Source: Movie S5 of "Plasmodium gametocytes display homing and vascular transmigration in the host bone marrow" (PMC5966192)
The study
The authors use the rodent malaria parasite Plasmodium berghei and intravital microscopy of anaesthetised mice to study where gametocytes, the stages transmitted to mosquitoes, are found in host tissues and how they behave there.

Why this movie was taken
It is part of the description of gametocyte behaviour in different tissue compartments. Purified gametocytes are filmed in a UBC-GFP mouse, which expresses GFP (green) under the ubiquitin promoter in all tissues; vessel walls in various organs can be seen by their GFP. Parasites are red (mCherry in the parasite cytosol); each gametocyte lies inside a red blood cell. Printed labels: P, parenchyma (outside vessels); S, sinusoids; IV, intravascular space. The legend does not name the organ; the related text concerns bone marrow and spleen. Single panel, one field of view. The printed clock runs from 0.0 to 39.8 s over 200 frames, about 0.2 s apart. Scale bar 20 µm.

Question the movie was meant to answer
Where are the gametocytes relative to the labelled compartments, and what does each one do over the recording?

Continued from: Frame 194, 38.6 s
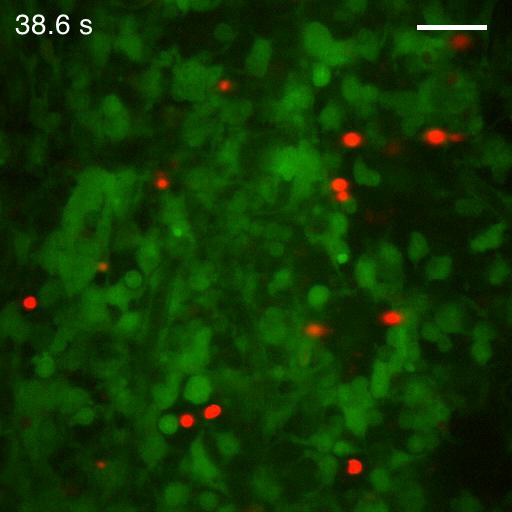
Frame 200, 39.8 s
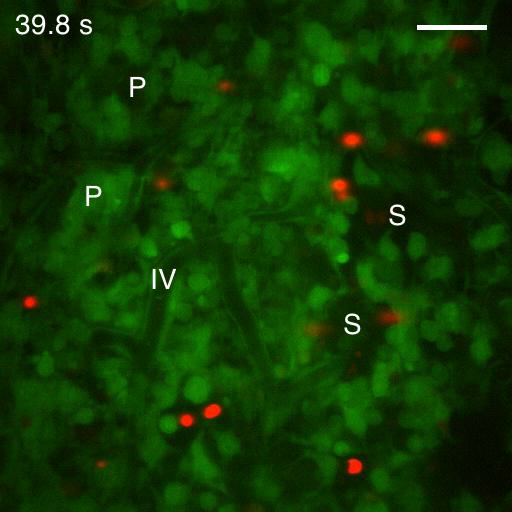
Blood flow keeps moving infected red cells to the end of the recording, while the resident gametocytes stay held. At 38.8 s a faint mCherry trace over 20 µm long follows the far limb of the arched vessel, consistent with another fast transit, and both limbs are clear by 39.8 s. Beyond the upper residents, two bodies show at once at 39.0 s, one lies beside the outermost resident at 39.4 s, and another at 39.6 s lies back near the first position, so several cells following one route fit better than one steady traveller. A further body lies beyond the lower sinusoid at 39.4 s. The small body beside the outermost resident at 38.6 s was probably also passing: it is missing at 39.8 s, though that resident is fairly sharp.

Over 39.8 s, the residents among host cells or bordering sinusoids (S) neither travel nor visibly cross a wall. Flow therefore explains the fast population, while adhesion, trapping or an extravascular position could explain the held one. The faint upper-sinusoid spots also persist, but their identity is unproven. Slow migration would need longer filming, and a vessel-lumen label would help place the sinusoid-edge parasites.

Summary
Gametocyte-infected red cells behave as two populations here: one is held in the tissue and one is carried by blood. At least a dozen residents among GFP-expressing host cells or beside sinusoids keep the same neighbours from 0.0 to 39.8 s. They blur and sharpen in place as breathing-like swings, often 0.6–1 s apart, change the plane of tissue in view. Their total drift of under 1 µm is shared with nearby host cells, so it is tissue movement rather than migration.

Other mCherry-positive bodies pass through narrow vessels from the first second. The arched vessel and its feeding branch hold one in about 35 of 200 views, usually for a single view, and the lumen is clear again soon after. Bodies are flattened in the IV limb and drawn out in the far limb, as line-by-line scanning would do to cells moving up the first and down the second (PMC6610068). The distortion and the brief sightings suggest several hundred micrometres per second. A second route beyond the upper residents holds bodies in about 60 views, with no readable direction. Flow probably drives this traffic; adhesion, trapping or an extravascular position could hold the residents.

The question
The movie answers this partly. Gametocytes among host cells, probably in parenchyma (P), and most beside sinusoids (S) stay put throughout; compare 0.0, 11.2, 22.6, 28.0 and 39.8 s. Infected cells in the intravascular space (IV) pass through, best seen at 23.8 s, when an 8 µm body nearly fills a lumen that is empty at 23.2 and 24.4 s, and at 31.6 s, when a 24 µm streak follows the same limb. A few bodies also appear briefly at the lower sinusoid's edge (0.6, 7.2, 15.0 and 30.6 s), so sinusoids probably carry moving cells too. Whether the sinusoid-edge residents adhere inside or lie outside is unresolved, because they focus in a different plane from the labelled vessel walls. No wall crossing or active migration is visible, but 40 s cannot exclude slow movement. Most travellers are single sightings, so individual cells cannot be tracked.

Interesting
1. Infected red cells pass repeatedly through a vessel little wider than themselves without lodging (23.8, 31.6, 37.0 s). They may be deformable enough to recirculate, as mature *P. falciparum* gametocytes are (PMC4423841). Passage is fairly certain, deformability here a guess, because scanning also distorts shape. Faster imaging, labelled plasma and microfluidic stiffness tests on staged gametocytes could test it.

2. Faint mCherry spots persist in the upper sinusoid while nearby narrow vessels carry fast cells. They could be retained infected cells or very slow flow. Persistence is clear, identity uncertain: autofluorescence or debris would look similar. Spectral imaging, an uninfected control and a plasma dye would separate these.

3. Some residents are paired, and the parasites flanking the lower sinusoid overlap GFP signal. Pairs could mark shared retention sites; overlap could mean contact with, or uptake by, host cells. Pairing is visible, although chance could explain it; uptake is speculative because blur mixes signals. Z-stacks with macrophage and endothelial markers, plus nearest-neighbour statistics, would test both.

